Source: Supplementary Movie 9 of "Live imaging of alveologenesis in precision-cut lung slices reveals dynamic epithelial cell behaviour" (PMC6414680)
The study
The authors cut 300 µm living slices from the lungs of postnatal mice, keep them in culture and film them for hours, to see how epithelial cells behave while alveoli, the gas-exchanging air sacs, are forming.

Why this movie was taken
It is part of the basic description of untreated tissue, from C57BL/6 mice at postnatal day 3. A FITC-conjugated EpCAM antibody labels epithelial cell membranes (shown in red) and SiR-DNA labels the nuclei of all cell types (cyan). Lungs were filled with agarose before slicing, and some may remain in the airspaces. Images are widefield, ×40, sharpened by deconvolution; the paper's 2D movies show a single best-focused plane. There is one panel. The letter 'a' marks alveolar airspaces; white dashed circles with yellow arrows mark two regions, A and B, chosen by the authors. Frames are 15 min apart; the printed clock (h:min:s) runs from 00:00:00 to 14:45:00. Scale bar 50 µm.

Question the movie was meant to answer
What happens to the epithelial cells and the tissue arrangement in regions A and B over about 15 h, if anything?

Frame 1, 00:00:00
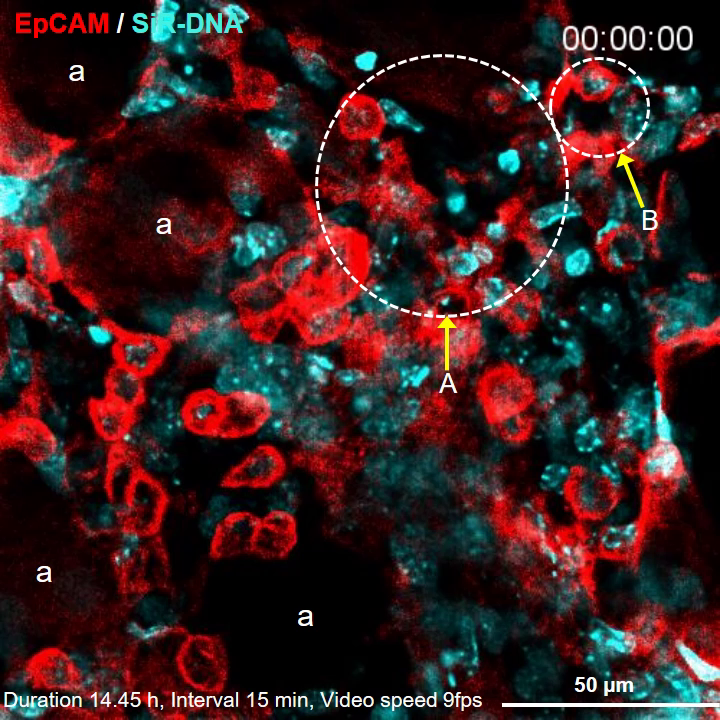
This is a mouse lung at postnatal day 3, when the wide sacs present at birth are starting to be divided into alveoli. Cuboidal type II cells make surfactant and serve as progenitors, while type I cells flatten into the thin gas-exchange surface. Beneath them lie fibroblasts, capillary endothelium and immune cells. In other work, myofibroblasts contract to raise septa (PMC10912381), or epithelium balloons outward through contracting mesenchymal rings (PMC11949025). How the epithelium itself moves is the question here.

At the start the epithelium is a mixture of shapes. Many EpCAM-outlined cells are rounded, roughly 10 µm across, and sit in clusters or short chains along the walls between airspaces, probably type II cells. Elsewhere EpCAM runs as thin lines along walls, as flattened epithelium would. Nuclei without a clear EpCAM outline crowd the thick walls and are probably mostly mesenchymal, endothelial or immune.

In region A, loosely grouped epithelial cells border an irregular EpCAM-negative area holding a few compact, bright nuclei. These could belong to immune or dying cells, so part of that area may be unlabelled cell bodies rather than open space. In region B, EpCAM-positive cells, including a rounded one on the upper side, already enclose a gap about 10 µm wide. Speckled nuclei without EpCAM border its remaining side. It may be a small lumen, though one plane cannot show whether it connects to a larger airspace.

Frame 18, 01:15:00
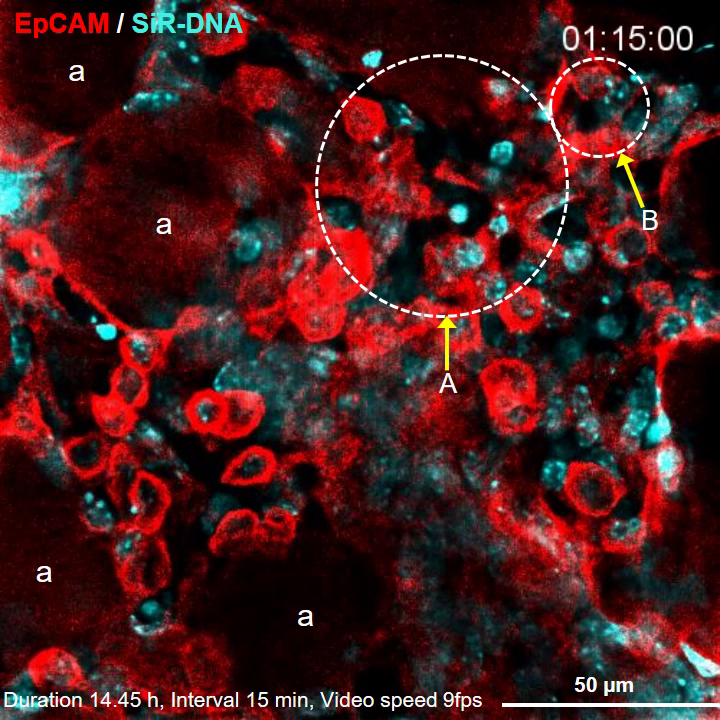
The epithelium is mostly holding its arrangement, with small local shifts and no clear rebuilding of either region yet. The chains of rounded, probably type II cells keep their neighbours, which suggests that their contacts with each other and with the wall are stable over an hour.

In region A, EpCAM-positive cells along the lower border are more sharply outlined, and a narrow EpCAM-positive strip has become clearer within the dark area. It could be an epithelial edge or protrusion extending inward, but much of the slice changed appearance together between 00:00 and 00:15, so tissue settling or a focus shift could also have exposed it. The compact nuclei there move only about 2–3 µm and do not visibly fragment, so they remain unidentified.

In region B, the gap narrows briefly by 00:45–01:00 and is partly restored by 01:15. Speckled nuclei without EpCAM, present beside it from the start, spread over its upper edge while the rounded epithelial cell there loses its sharp outline. Neighbouring cells may have crowded the gap, or the plane may have shifted; it does not close.

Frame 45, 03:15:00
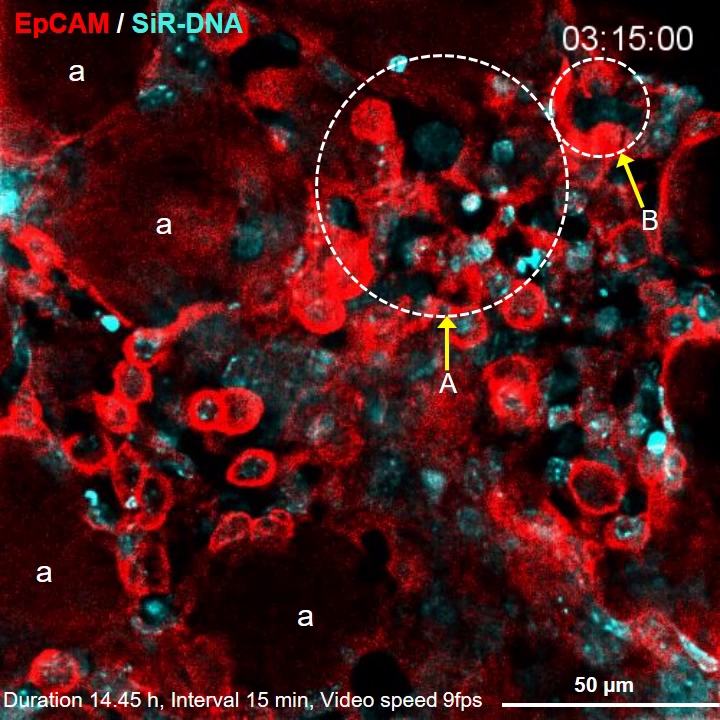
The epithelium in region A is becoming an open meshwork, with EpCAM-positive cells drawn out as bands around rounded gaps, while the rounded, probably type II cells elsewhere largely keep their neighbours. A body about 11 µm across with faint, diffuse SiR-DNA signal emerges gradually in the upper part after about 01:45, and EpCAM-positive tissue borders it. It could be a cell entering the plane or a cavity holding dye, so lumen formation is not established. The earlier EpCAM strip now joins the material between this body and the gap around the bright compact nucleus, which shifts about 4 µm.

A cell at A's lower edge is probably dying. The dim, diffuse nucleus that occupied its small gap brightens at 02:00, and by 02:15–02:30 bright separate clumps of DNA lie in the same place, as in apoptotic condensation and fragmentation. A lobed immune-cell nucleus moving into the plane remains possible.

In region B, the gap has widened to roughly 15 µm and holds faint nuclear signal, so the earlier narrowing did not last. Epithelial cells thicken into a cup along its left and lower sides, probably by moving or reshaping, though focus drift may contribute.

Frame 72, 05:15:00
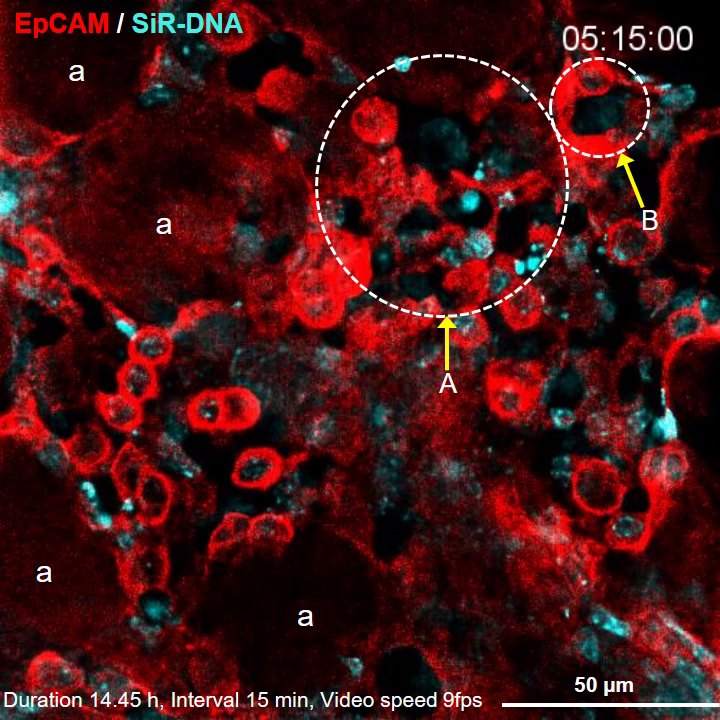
The epithelium is bounding the spaces in both regions more clearly. In region B, epithelial cells now form a thick, nearly continuous rim above, to the left of and below a gap about 12–13 µm wide. The rounded cell that sat on its upper side at the start regains a sharp outline between about 03:30 and 04:15, so it is returning to view rather than newly joining. The rest of the rim is smoother and thicker, but the side away from A is still loosely bounded. These cells are probably reshaping around a small existing lumen.

In region A, short EpCAM-positive pieces become a longer band between the faint body and the gap holding the compact nucleus, mostly by 04:30. Cells are probably stretching or linking up. That gap is smooth and round with the nucleus to one side, so it may be the unlabelled body of a rounded non-epithelial cell rather than open space. The faint body loses its round outline, yet its diffuse signal still cannot separate cell from dye-filled cavity. The clumped DNA stays in rounded lumps, which favours a dying cell.

Elsewhere, rounded epithelial chains keep their neighbours, while a bright nucleus against an airspace wall elongates and shifts roughly 5 µm along it, probably a motile non-epithelial cell.

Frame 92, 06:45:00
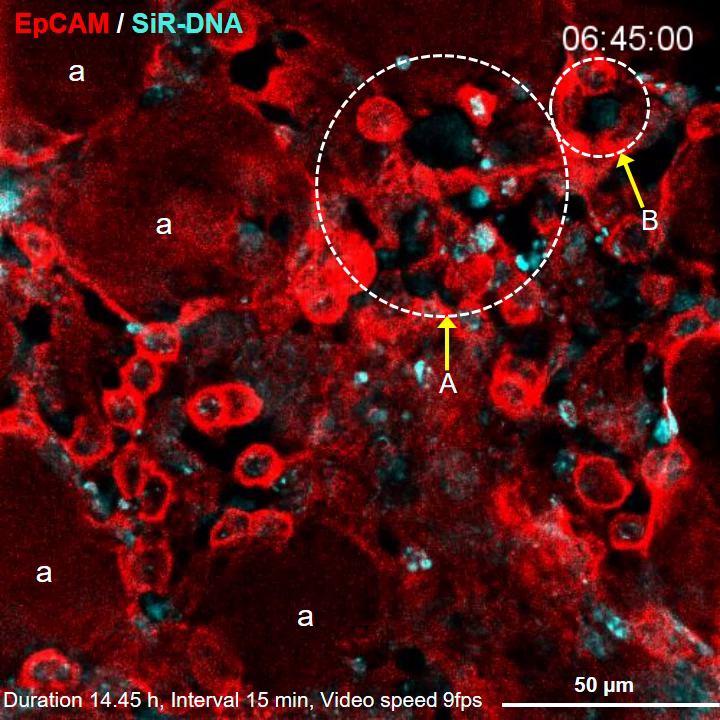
The epithelium is joining up along the borders of both regions. In region A, the EpCAM-positive band lengthens into an almost continuous wall about 35 µm long that reaches the tissue beside region B, most clearly by 06:30. Above it, the former faint body becomes a sharply bounded dark space about 16 µm wide, which now favours a cavity holding diffuse dye over a cell. Cells are probably stretching and connecting around it.

At 05:30 an EpCAM-positive cell with bright, condensed DNA appears beside the cavity and remains to 06:45. It could be arrested or slow in mitosis, or dying; no chromosome separation is visible. The clumped DNA at A's lower edge merges into fewer pieces, which still fits a dying cell.

In region B, the gap loses about a quarter of its area between 05:15 and 06:15 and is then about 8–9 µm across, as EpCAM-positive material fills in the side away from A and makes the rim nearly complete. Cells are probably moving in around the lumen.

Below region A, a bright crescent-shaped nucleus appears at 06:30 and has moved or reoriented by 06:45, probably a fast leukocyte. By 06:45 several bright, round DNA pieces lie beside an airspace, another possible dying cell.

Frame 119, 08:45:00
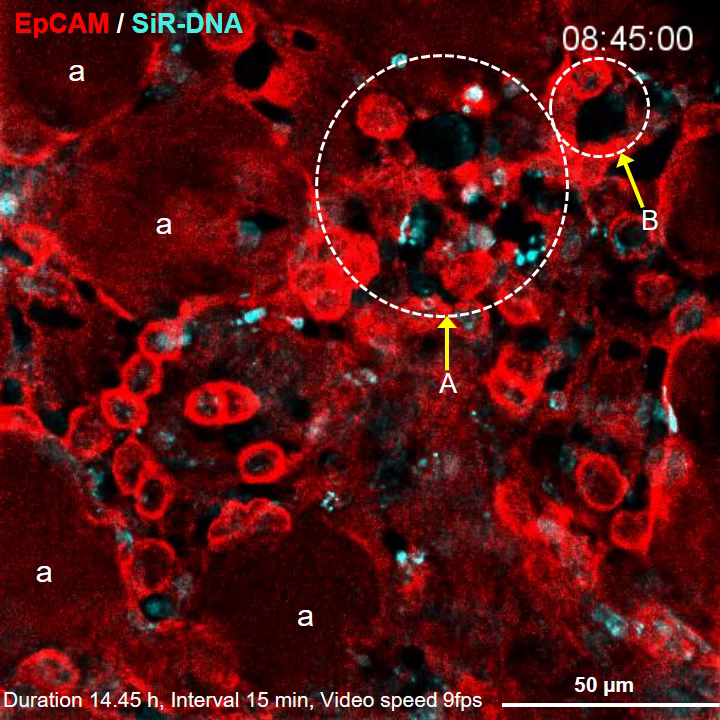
Region B's epithelium is remodelling around a persistent space rather than sealing it. The gap changes little until about 07:30, then widens slowly from about 8 to 10 µm at its narrowest, with its upper, lower and inner rim cells staying in place. Its faint nuclear signal drops sharply at about 07:00, when the plane may also have shifted. The earlier narrowing was therefore temporary.

In region A, the cavity stays about 16 µm wide with a clear outline, which supports a stable space. The epithelial band below it thickens in the middle but is less continuous toward B by 08:45, so the link is not yet a settled wall.

Nuclear breakdown is probably under way in several places. The condensed-DNA epithelial cell loses its bright DNA at 07:15–07:45, regains it at 08:00, and at 08:45 shows a bright body with a small separate fragment; death is favoured, but the plane may be crossing it. The DNA at A's lower edge separates again into several round pieces. By 08:00, bright speckled DNA appears in the lower-left gap, then gathers against one wall, as a dying cell or a phagocyte carrying debris would. The round DNA pieces beside the airspace below A are brightest at about 07:00–08:00 and then fade.

The rounded epithelial chains elsewhere keep their neighbours.

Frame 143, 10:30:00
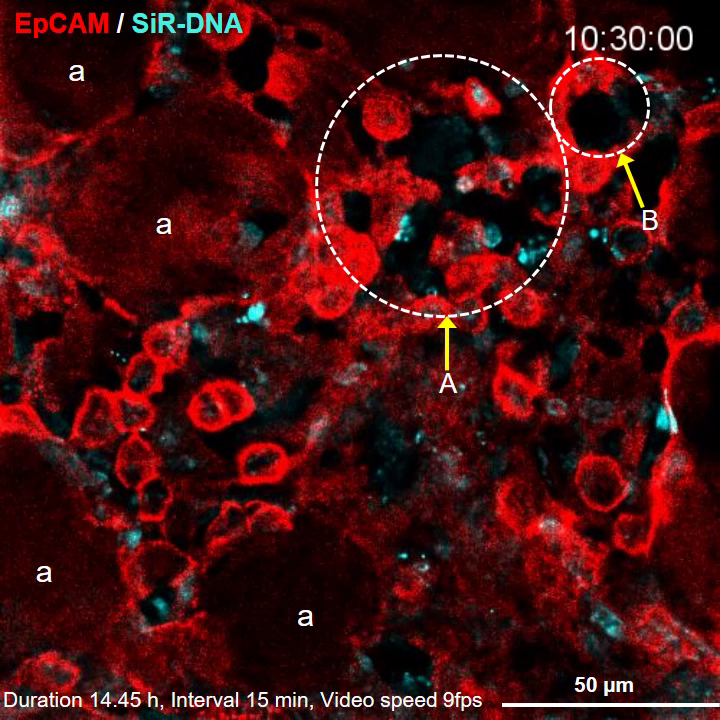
The epithelium is opening up in both regions. Region B grows most: its space enlarges by about half, from roughly 130 to 200 µm², mainly from 09:00 to 10:30, and its narrowest width goes from about 10 to 13 µm. It becomes rounder and nearly free of nuclear signal. The lower rim thins and the distinct cell on the upper side flattens into a thick rim, which fits cells spreading around a widening lumen.

In region A, the small gaps below the EpCAM-positive band enlarge and run together, mostly between 09:30 and 10:30, into an irregular space more than 20 µm across. The band also breaks near its middle, so the earlier wall-like link was temporary. Epithelial cells are probably retracting or sliding apart and spaces may be merging, although gaps also darken elsewhere in the slice, so a change of plane may contribute. The compact nucleus moves about 3 µm toward the band's end, where it overlaps EpCAM signal but stays round.

The epithelial cell above A's cavity regains a clear EpCAM outline and changes shape, and its DNA comes and goes from the plane, which weakens my earlier reading of death. Clumped DNA persists in the lower gaps, with no clear sign of clearance. The rounded chains elsewhere keep their neighbours, but one touching pair begins to tilt.

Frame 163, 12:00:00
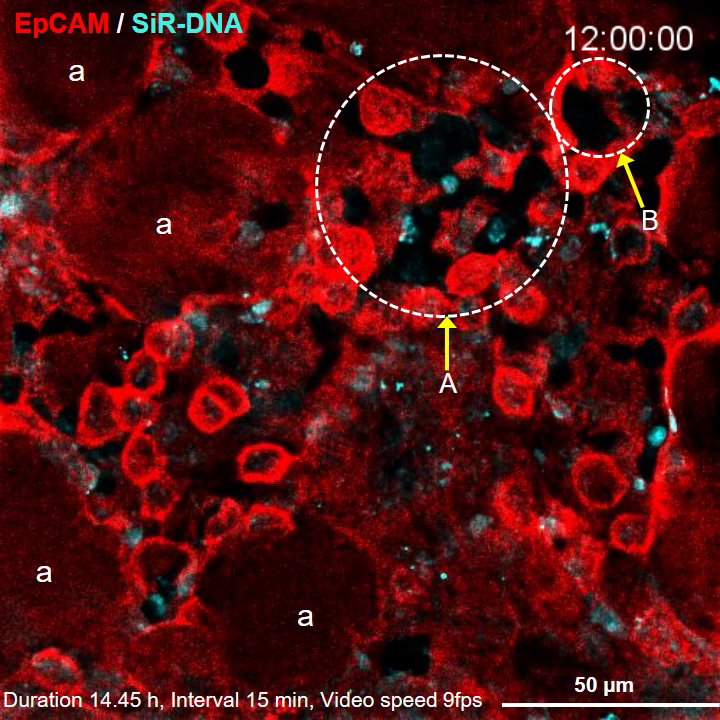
The epithelium in region A keeps pulling apart into separate cells around connected spaces. The upper EpCAM-positive band, still linked to B's rim at 10:30, shortens into an angular cell as a dark gap opens between them, mostly from 11:15. Its inner tip withdraws from the compact, round nucleus that has been in region A from the start, leaving that nucleus without EpCAM in the space by 11:45. It therefore probably belongs to a non-epithelial or long-dying cell rather than one newly shed. Below, one epithelial cell becomes a compact oval. Lost contacts and retraction probably explain this, since the cavity above persists.

The EpCAM-positive cell above that cavity travels roughly 10 µm along it, with condensed DNA bright again at 11:30–11:45, then is nearly lost from the plane. Its fate is unresolved.

In region B, the space stays round until about 11:15. A spur from the rim is visible at 11:30, and by 12:00 a faint EpCAM-positive strand slants across, leaving a slot on one side and darkness on the other. It could be a thin protrusion or a fold of wall entering the plane; the space has not closed.

Of the rounded cells elsewhere, most keep their neighbours, but one touching pair turns in place until its shared border lies obliquely.

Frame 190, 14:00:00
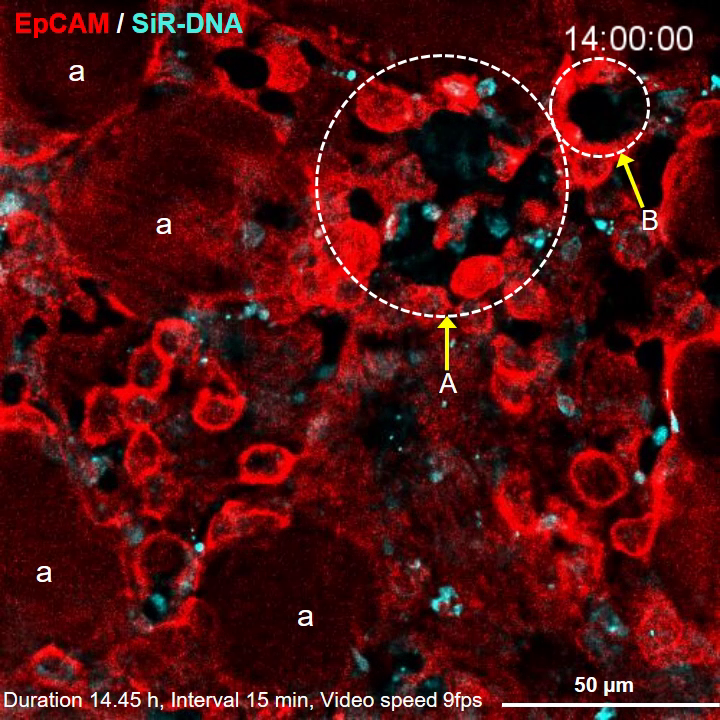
The epithelium keeps reshaping around lasting spaces instead of sealing them. In region B, the strand across the space is gone by 12:30, and by 14:00 a smooth, nearly complete rim encloses a round space about 13–15 µm wide. This favours a lasting lumen.

In region A, the central epithelial cell stretches up to the angular cell by 13:00–13:30, rebuilding a bridge below the cavity. It then separates and narrows by 14:00, leaving the spaces broadly connected. Contacts are probably being made and lost repeatedly. The compact nucleus shifts about 8 µm downward, passing along the tip of the facing epithelium, and stays intact, which weakens the dying-cell reading.

The cell above the cavity reappears with bright DNA at 13:30–13:45. A nucleus without EpCAM, stationary about 10 µm away until 13:30, moves roughly 6 µm and touches it by 14:00. The second DNA body is thus a migrating neighbour, probably an immune or stromal cell, and not a product of division. A transient cluster of round DNA pieces well below region A at 14:00 suggests a dying cell or a phagocyte with debris.

Most rounded chains keep their neighbours. The turning pair comes to lie one cell above the other by about 13:00, and the upper cell then shrinks in the plane.

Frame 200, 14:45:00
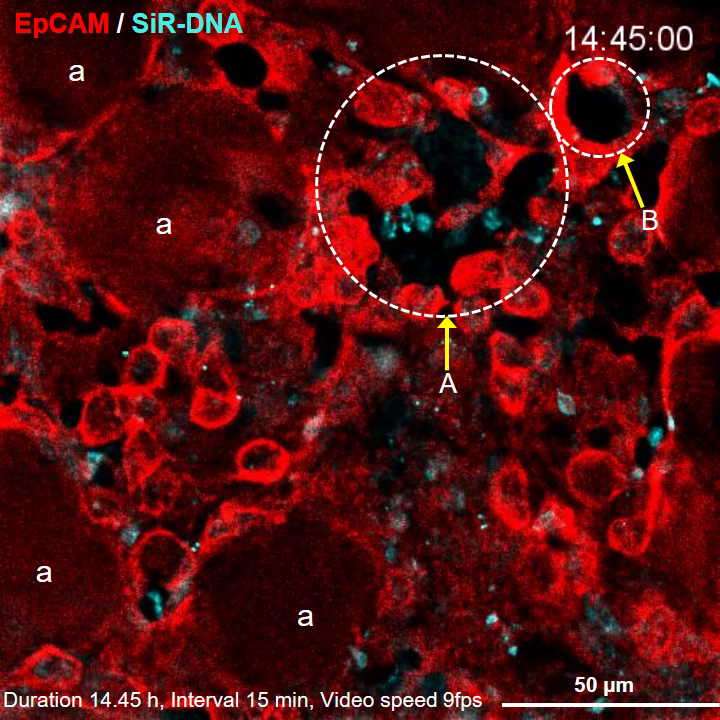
The epithelium ends the movie by reconnecting around open spaces. In region A, the angular cell extends toward the cell above the cavity, first as a thin strand at 14:30, and broadly rejoins B's rim by 14:45. The bridge lost at about 11:15 is thus rebuilt, separating the cavity from the space to its right. The central cell shrinks to a small oval and the lower spaces stay joined. Speckled DNA gathers into round lumps at their left edge, which suggests a dying cell or a phagocyte with debris. The EpCAM-negative nucleus stays against the cell above the cavity without merging with it.

In region B, EpCAM-positive material briefly bulges in from below at 14:15, yet a smooth-walled space about 13 µm wide remains at the end.

Over 15 h, B's existing, partly bounded gap becomes a larger, well-rimmed lumen-like space, and A's loose cells come to line broad, connected spaces. Hollowing through cell stretching and changing contacts is the likely process. Drift through a single plane explains some brief changes, but the paper's companion movie of this field, which keeps out-of-focus light, also shows both regions clearing progressively (Supplementary Movie 8). Most rounded chains keep their neighbours.

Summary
The postnatal day 3 epithelium reshapes locally within a largely stable tissue framework. Epithelial cells stretch, retract and make or lose contacts around spaces, while most rounded, probably type II, cells keep their neighbours and the large airspaces keep their positions. In other normal P3 slices, epithelial cells likewise moved only about 2.5 µm net in 13 h on average (PMC7658195).

In region A, loosely grouped cells become a meshwork by 03:15 and border a cavity about 16 µm wide by 06:45. From 09:30 to 12:00 the lower gaps enlarge and join as the epithelial band breaks up. A bridge is remade and lost around 13:00–14:00, and by 14:45 cells have reconnected beside region B.

In region B, cells surround a small gap from the start. Its rim thickens by 05:15, the gap narrows to about 8–9 µm by 06:15, then widens by about half, from 130 to 200 µm², between 08:45 and 10:30. A faint strand crosses it at 12:00 and is gone by 12:30. It ends as a smooth-walled space about 13 µm wide.

In other work, contractile myofibroblasts raise septa (PMC10912381), or epithelium balloons out through contracting mesenchymal rings, with apparent septal ingrowth attributed partly to single-plane viewing (PMC11949025). Neither myofibroblast force nor a lasting new septum is visible here.

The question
The movie answers largely. Both regions change: epithelial cells that were loosely arranged come to border clearer, larger spaces. In A, frames 03:15, 08:45, 12:00 and 14:45 show a meshwork, then a bounded cavity, then joined lower spaces among separated and partly reconnected cells. In B, comparing 00:00 with 08:45 and 14:45 shows a partly bounded gap becoming a larger, nearly complete epithelial ring, despite temporary narrowing.

Drift through one plane could mimic some steps. However, a companion movie of this same field that keeps out-of-focus light (Supplementary Movie 8) shows the dark area in B rising from almost none to about 150 µm² and that in A rising about eightfold, against about twofold across the field. This supports true hollowing by cell movement and shape change. The movie still cannot show whether the spaces connect to airspaces or form alveoli, and dark areas can contain unlabelled cells. Nor can one slice show how common the process is.

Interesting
1. The spaces in A and B stay darker than the labelled airspaces, whose diffuse EpCAM-channel haze rises through the movie. They may be separated from those airspaces, hold different contents or, for some gaps, be vessels, interstitial clefts or unlabelled cells. The contrast is clear, but its cause is uncertain because out-of-focus signal could add haze. Test with airway-delivered dextran, endothelial and apical markers, and z-stacks.

2. A nucleus at A's lower edge goes from diffuse to condensed at 02:00 and to separate clumps by 02:30, and clumps remain there for hours; DNA lumps also recur in A's lower spaces (08:00, 14:45). Cell death or slow debris clearance may accompany opening, or reflect slicing and imaging damage. Confidence is moderate for nuclear fragmentation and low for a causal role. Test with a live caspase reporter, a macrophage reporter and caspase inhibition.

3. A touching pair of rounded epithelial cells left of centre lies side by side until about 10:00, tilts steadily and lies one above the other by about 13:00, keeping a shared border throughout; the upper cell then shrinks from view. Cells probably rotate around each other while keeping contact. Confidence is moderate, since both can be followed every 15 min but only in one plane. Test by sparse membrane labelling and 3D tracking, with and without myosin inhibition.

